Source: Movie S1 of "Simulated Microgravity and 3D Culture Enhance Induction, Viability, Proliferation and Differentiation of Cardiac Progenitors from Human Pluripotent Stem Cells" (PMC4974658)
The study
The authors turn human pluripotent stem cells into heart muscle cells (cardiomyocytes) and compare three culture conditions: flat 2D culture under standard gravity (2D-SG), 3D spheres of cardiac progenitors under standard gravity (3D-SG), and 3D spheres kept for 3 days under simulated microgravity in a random positioning machine (3D-MG). They compare viability, purity, yield and function of the cells.

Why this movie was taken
It shows the 2D-SG culture at differentiation day 20; two companion movies show the 3D-SG and 3D-MG cultures at the same day. The text cites it where it describes cells from the IMR-90 iPSC line, induced with activin A and BMP4, so that is probably the line filmed, but the caption does not name it. The image is greyscale, a single panel, with no marker or dye mentioned; it appears to be transmitted light. No drug treatment is mentioned. 100 frames; the frame interval, total duration and scale are not given, and no clock or scale bar is visible in the frames supplied.

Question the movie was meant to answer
Does the 2D culture show any spontaneous contraction at day 20, and if so, where in the field, how much of it, and with what rhythm?

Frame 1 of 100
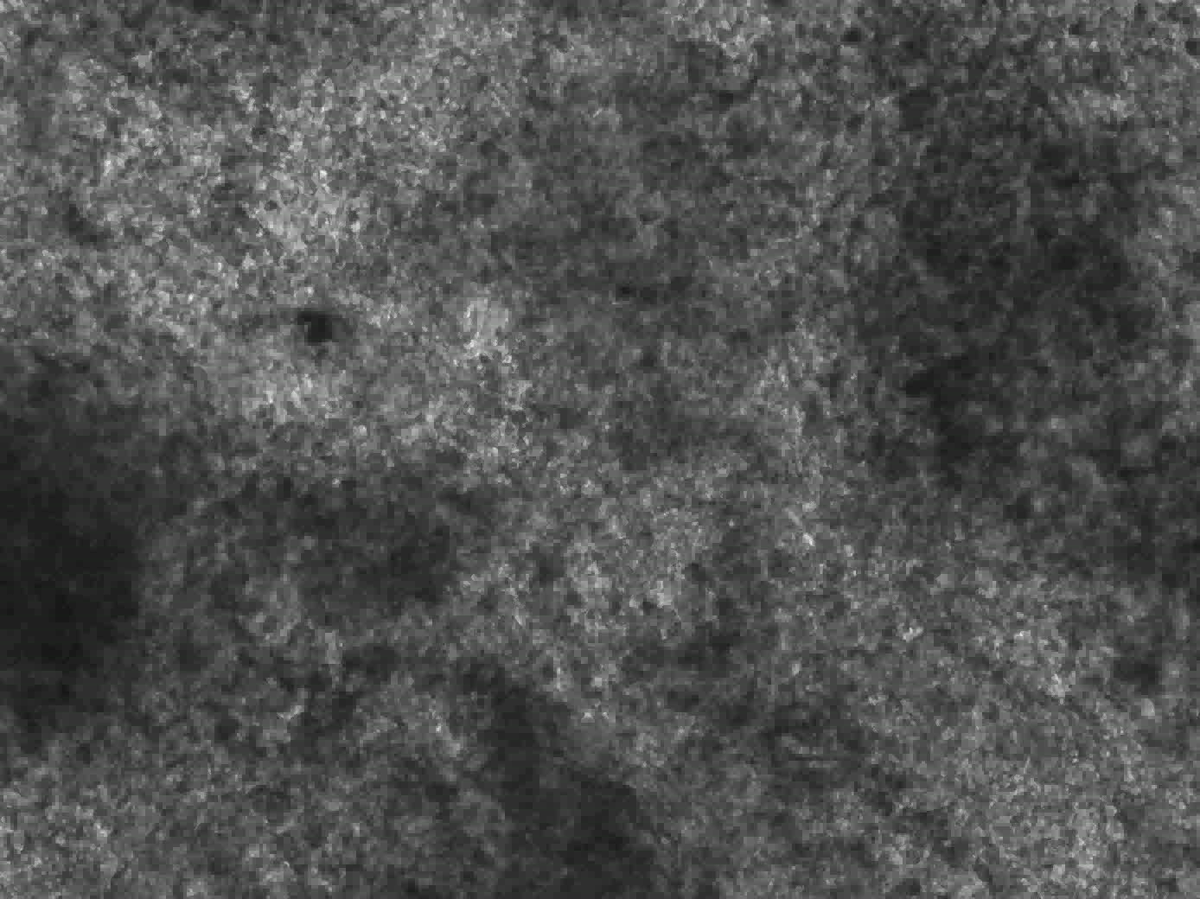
By day 20 this flat culture should be a mixture of cardiomyocytes and non-muscle cells, descended from pluripotent cells that activin A and BMP4 pushed through mesoderm and cardiac progenitor stages. In other work, stem cell-derived cardiomyocytes of this age are immature and fire on their own: pacemaker currents and calcium cycling from the sarcoplasmic reticulum depolarize the membrane, L-type channels admit calcium, ryanodine receptors release more, and the sarcomeres shorten. Gap junctions pass the impulse between cells, so well-connected muscle beats together, while isolated patches keep their own rhythms and non-muscle cells are merely tugged along. The movie therefore tests how much working muscle the 2D method yields and how well it is coupled.

Here the cells have grown into a confluent, crowded layer with no obvious bare gaps; individual borders are hard to make out. The layer is uneven: brighter granular areas are probably thinner, whereas the broad dark patches, including the one enlarged, are probably piled-up cells that absorb and scatter more of the transmitted light. Thickness alone does not identify muscle, and no sarcomeres can be resolved. A single frame cannot show whether any region is contracting or at rest, so this serves as the reference position for detecting later displacement.

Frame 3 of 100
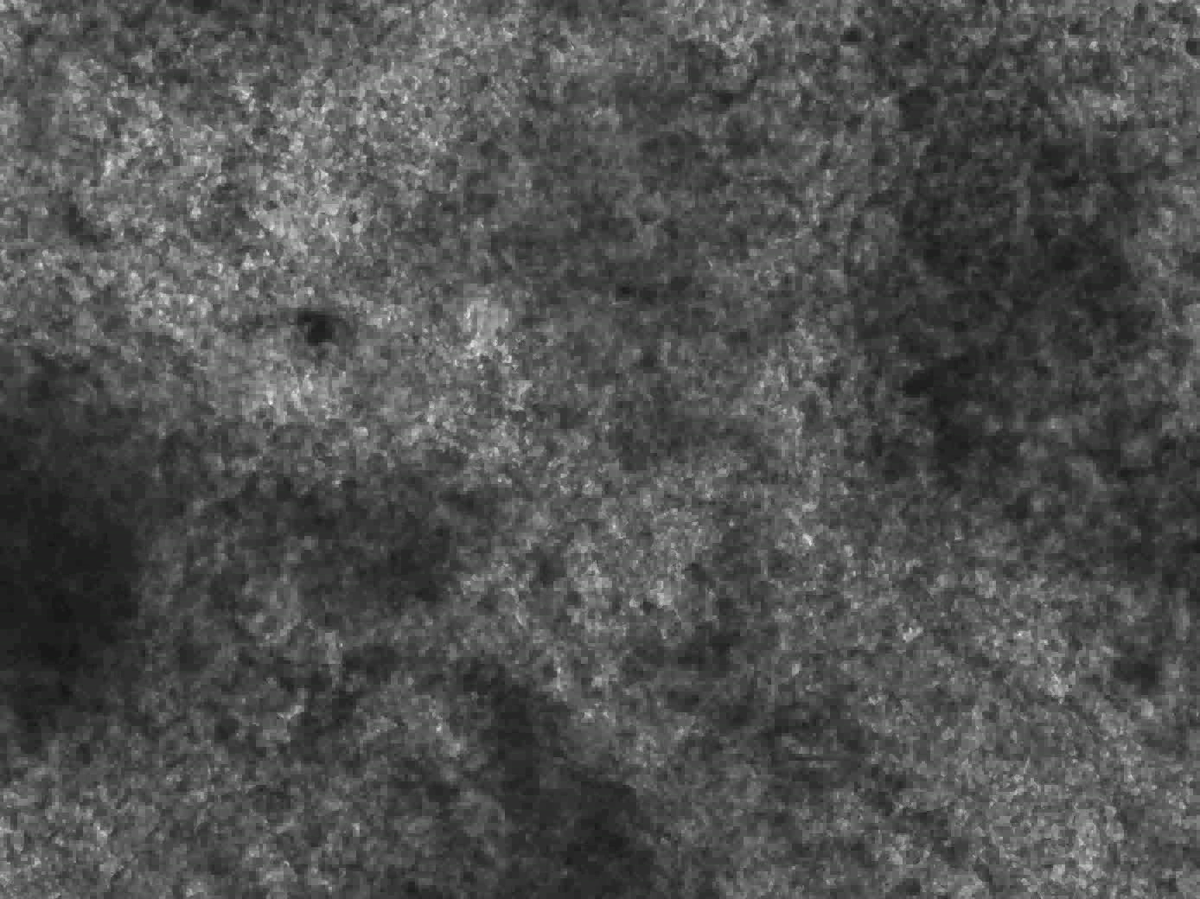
The culture is probably finishing a relaxation as the movie opens. Between frames 1 and 3 the tissue settles by a very small but coordinated amount. The thick patch opposite the dark body slides back toward the field centre by about one twenty-fifth of the dark body's width, and the dark body eases toward the thick patch nearest it by a similar or slightly smaller distance. Most of the movement is over by frame 3, a decelerating creep that different regions share in different directions. Recompression of the image would not produce that, and neither would a shift of the whole field.

Such a tail would follow a beat that ended just before recording: calcium is pumped back into the sarcoplasmic reticulum, the sarcomeres let go, and stretched cells and matrix recoil. No shortening is seen yet, so this is only indirect evidence of muscle. Slow settling of the layer for another reason would look similar, and a later displacement that returns to these positions and repeats would decide it.

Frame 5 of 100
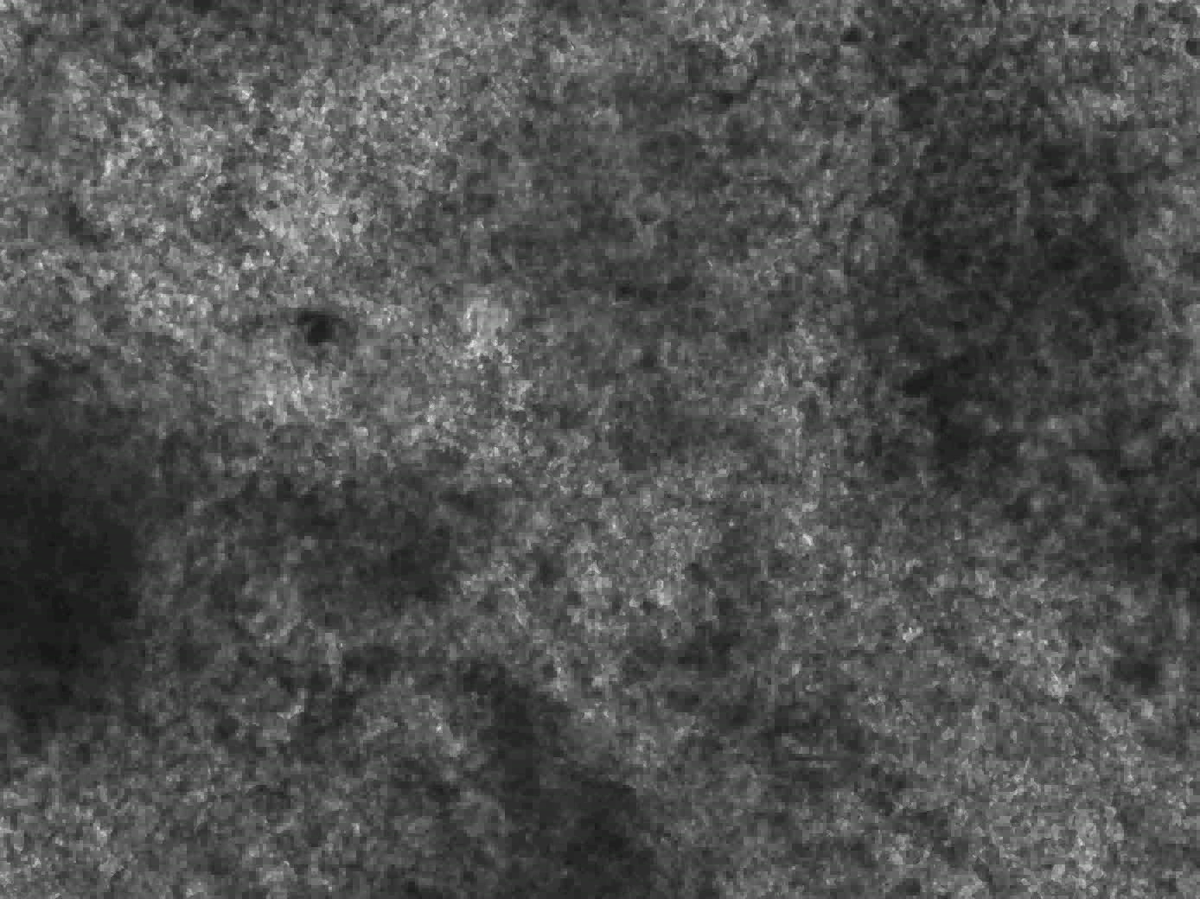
The culture is at mechanical rest through frame 5. The small settling movement of the first frames has died away, and the dark body, the bright cluster beside it and both thick patches now hold the same positions to within about one hundredth of the dark body's width. The only remaining differences are slight changes of grain with no shared direction, which could come from recompression of the image.

This stillness fits diastole: cytosolic calcium low, sarcomeres slack, and the membranes of any pacemaking cells drifting slowly toward threshold. It does not show that the muscle is silent or sparse, because spontaneously beating cells spend much of each cycle relaxed. How long the pause lasts in real time cannot be said without the frame interval. What it does provide is a stable relaxed configuration of the whole layer, against which any later shortening can be judged.

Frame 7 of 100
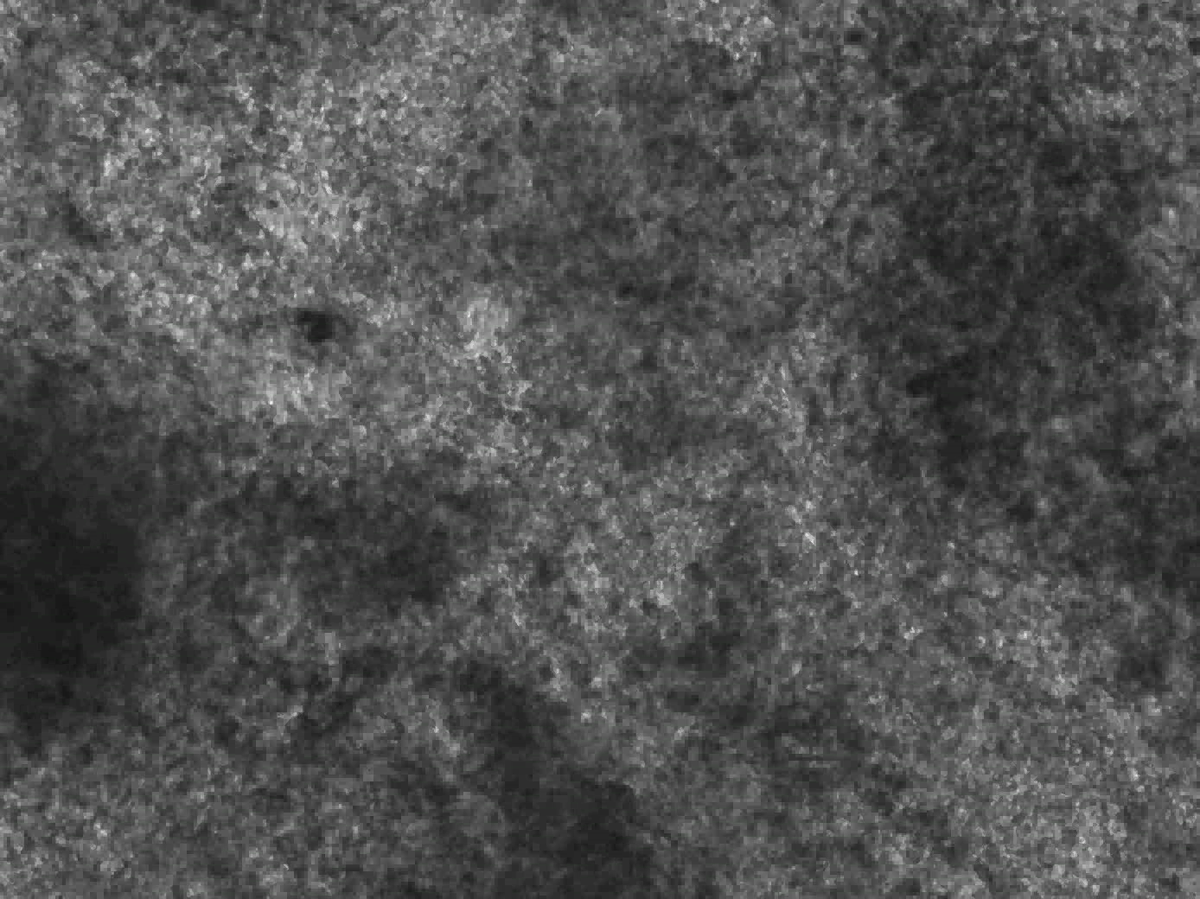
The culture begins to contract at frame 7. After lying still through frames 5 and 6, about seven in ten of the regions sampled across the layer shift at once. The thick patch opposite the dark body is drawn toward the field margin behind it by about a seventh of the dark body's width, and a bright landmark beside that patch is pulled toward it by about half as much. The dark body moves less, away from the thick patch nearest it. Because regions move in different directions and keep their detail, this is deformation of the tissue and not a jolt of the dish or a redrawn image.

The abrupt start after a flat rest is what excitation should give: an impulse spreads through gap junctions, L-type channels open, stored calcium is released and sarcomeres shorten across many cells within a frame or so. The movement is strongest on the side of the opposite patch. That side may have been excited first, or may simply contain more or freer muscle.

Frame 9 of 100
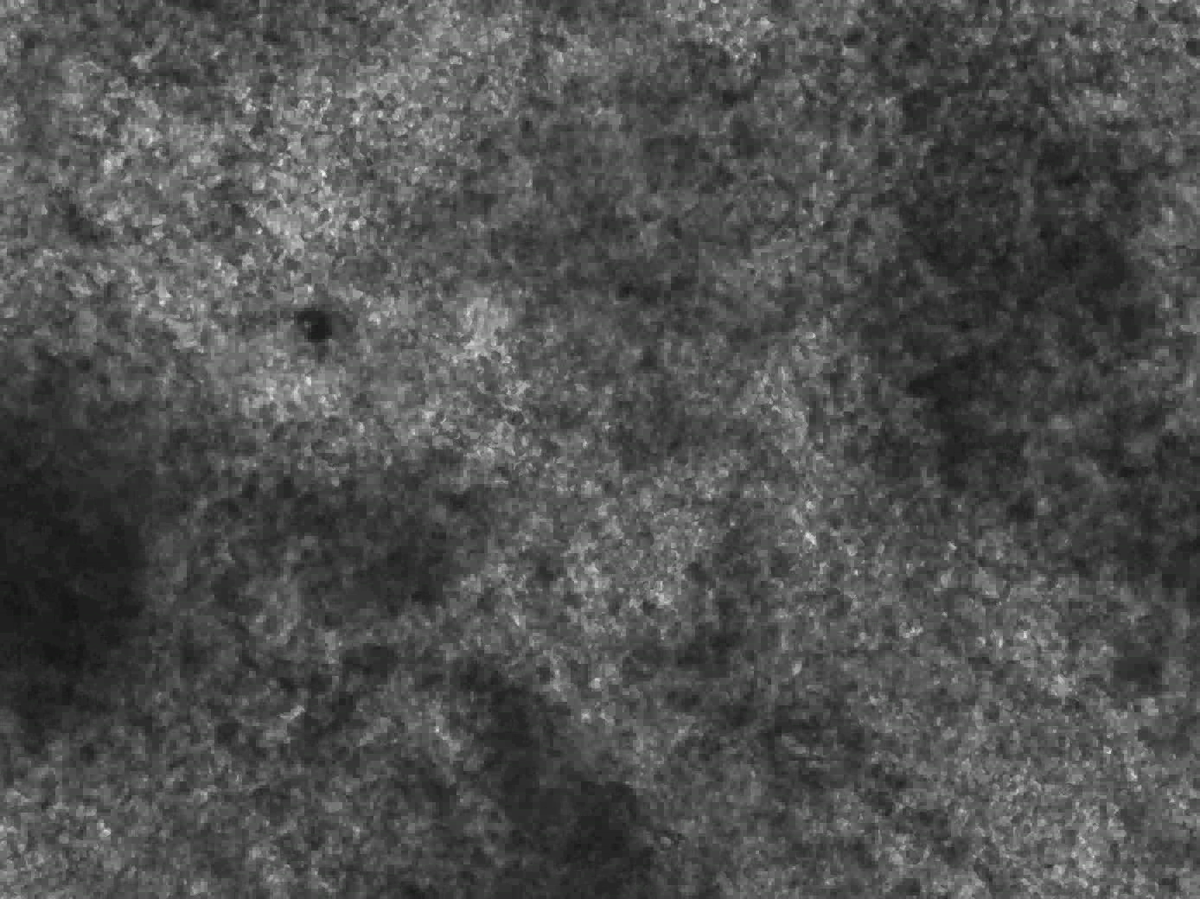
The culture completes the shortening phase of a clear beat at frame 8 and is relaxing by frame 9. At the peak more than nine in ten of the sampled regions are displaced. Both thick patches move by about a quarter of the dark body's width: the one nearest the dark body toward the field centre, the opposite one toward the margin behind it. The dark body moves by about a tenth of its own width and looks slightly more compact. The lighter tissue between the dark body and the opposite patch is meanwhile pulled apart by about 4%, so shortening muscle on either side probably stretches a weaker or more passive zone between.

Relaxation is not simultaneous. By frame 9 the tissue around the opposite patch is already halfway back, whereas the tissue around the dark body is still almost fully displaced. It had also lagged at frame 7, so excitation probably reaches it later, though slow viscoelastic transmission of the pull could also delay it. Many coupled cardiomyocytes must be firing together for the movement to span the field.

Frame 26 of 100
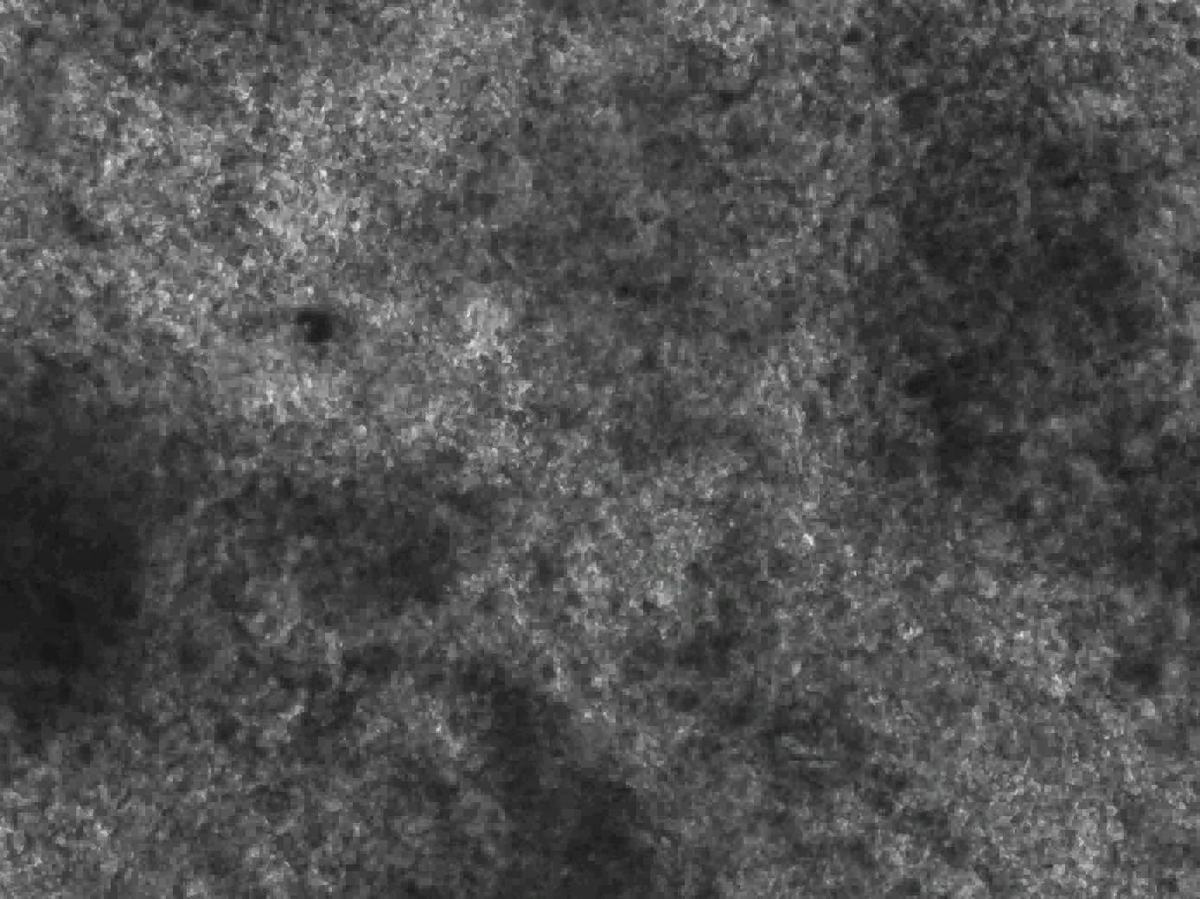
The culture beats spontaneously and as a sheet, with two further contractions between frames 9 and 26. The first beat has relaxed by about frame 11. The second starts faintly at frame 15, is at its height at frame 16 and has mostly relaxed by frame 18; the third fills frames 24 and 25 and is largely over by frame 26. With the first, the three beats are centred 8.3 and 8.3 frames apart, already a regular rhythm. Between them the layer lies still and returns to the same resting layout, so it deforms elastically and does not remodel.

Each beat repeats the same pattern: both thick patches shift by about a quarter of the dark body's width, and the lighter zone between them is stretched. The opposite patch again leads, beginning at frame 15 and releasing by frame 17 while the tissue around the dark body is still at full displacement. A repeated lead from one side fits one pacemaking region whose impulse is carried through gap junctions. Strong, field-wide contraction means that much of this layer contains, or is firmly attached to, coupled muscle.

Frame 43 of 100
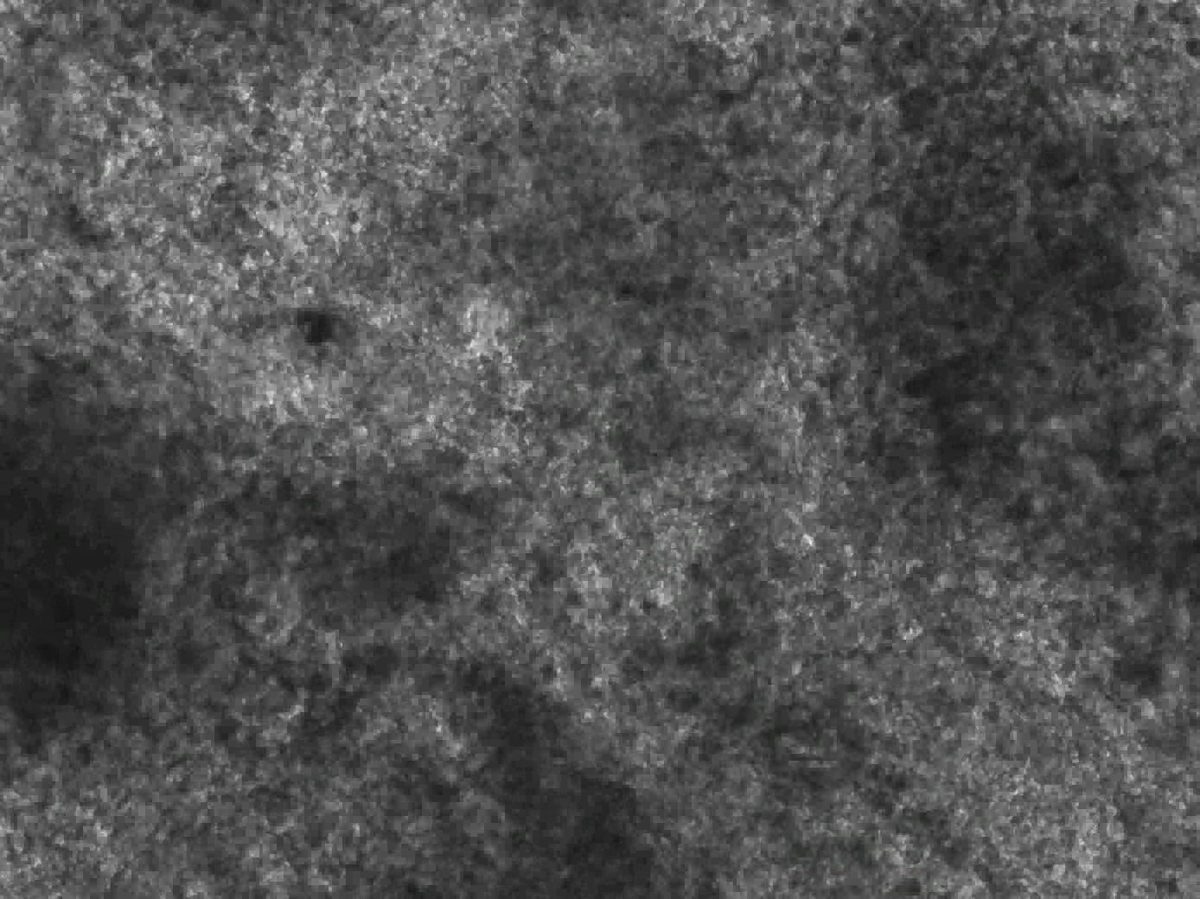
The culture continues to beat across the whole field at an unchanged pace. Two more contractions fall in this stretch, at frames 32–34 and 40–42, centred 8.2 and 8.3 frames after the beats before them. At frame 41 the bright landmark beside the opposite patch is pulled toward it by nearly a fifth of the dark body's width, the patch itself moves further in the same direction, and an oval detail at its margin distorts and fades. By frame 43 only about a tenth of the displacement remains. The landmark lies in tissue that is being stretched, so it is probably dragged by muscle in and beyond the patch and not shortening itself.

The beat has a fixed shape: shortening within about one and a half frames, a fall to a tenth or so within two more, then a slow creep to rest. That fits calcium release, faster reuptake and a viscoelastic recoil of cells and matrix. The tissue around the dark body is again last to peak and last to let go, so the sequence across the field is stable from beat to beat.

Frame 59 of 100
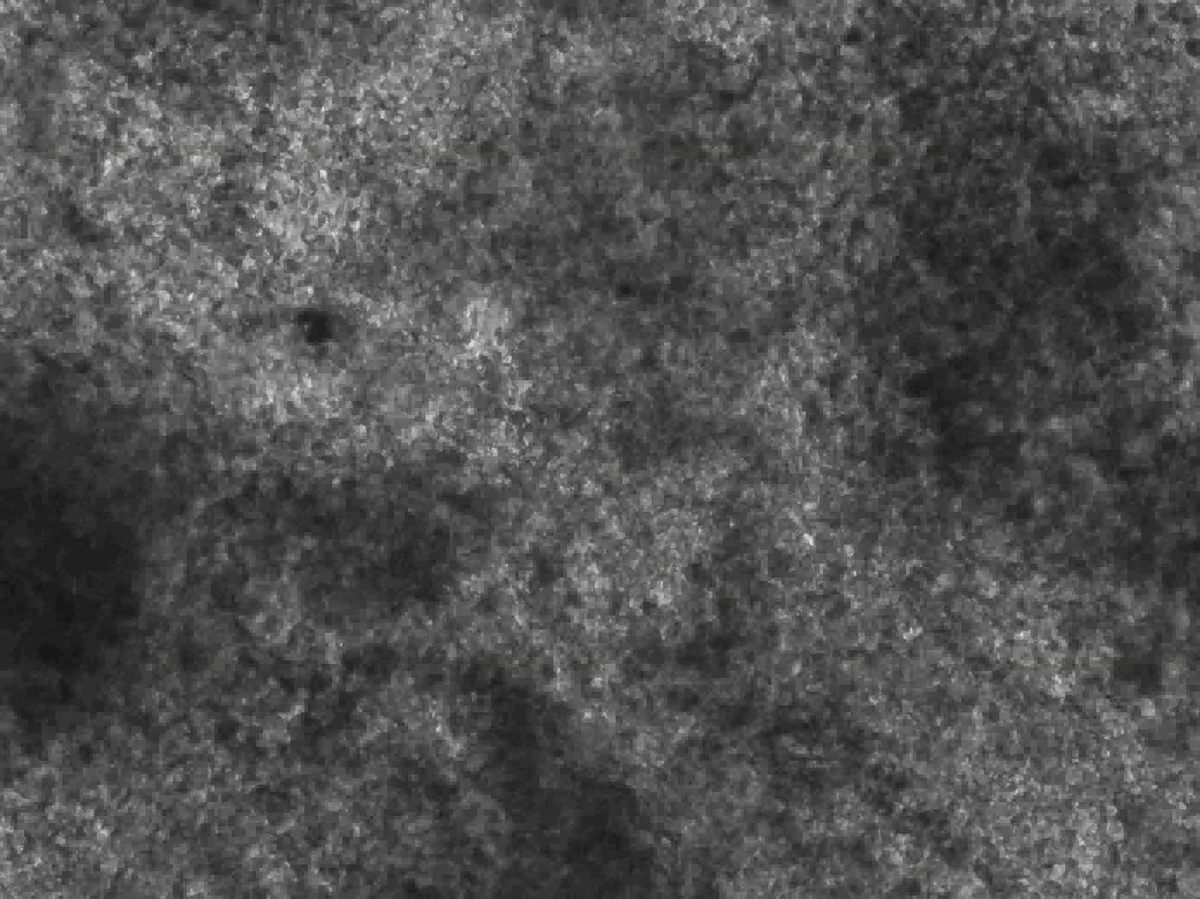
The culture beats twice more, at frames 48–50 and 57–59, without loss of strength. The centres of these beats fall 8.3 frames after their predecessors, as before. At frames 57 and 58 the bright landmark is drawn toward the opposite patch and the oval detail at its margin disappears; by frame 59 the landmark is nearly back and the oval returns faintly. The rest of the layer takes part: both thick patches again shift by about a quarter of the dark body's width and over nine in ten sampled regions move.

The dark body moves by only about a tenth of its width, but this does not make the contraction local. It sits where pulls from several sides largely balance, so small displacement there can coexist with active muscle around it. At frame 59 its surroundings hold nearly half of their displacement, while those of the opposite patch hold less than a fifth, the same lag as in earlier beats. A constant interval and a constant order point to a stable pacemaking site with reliable gap-junction coupling, although the site itself is not visible.

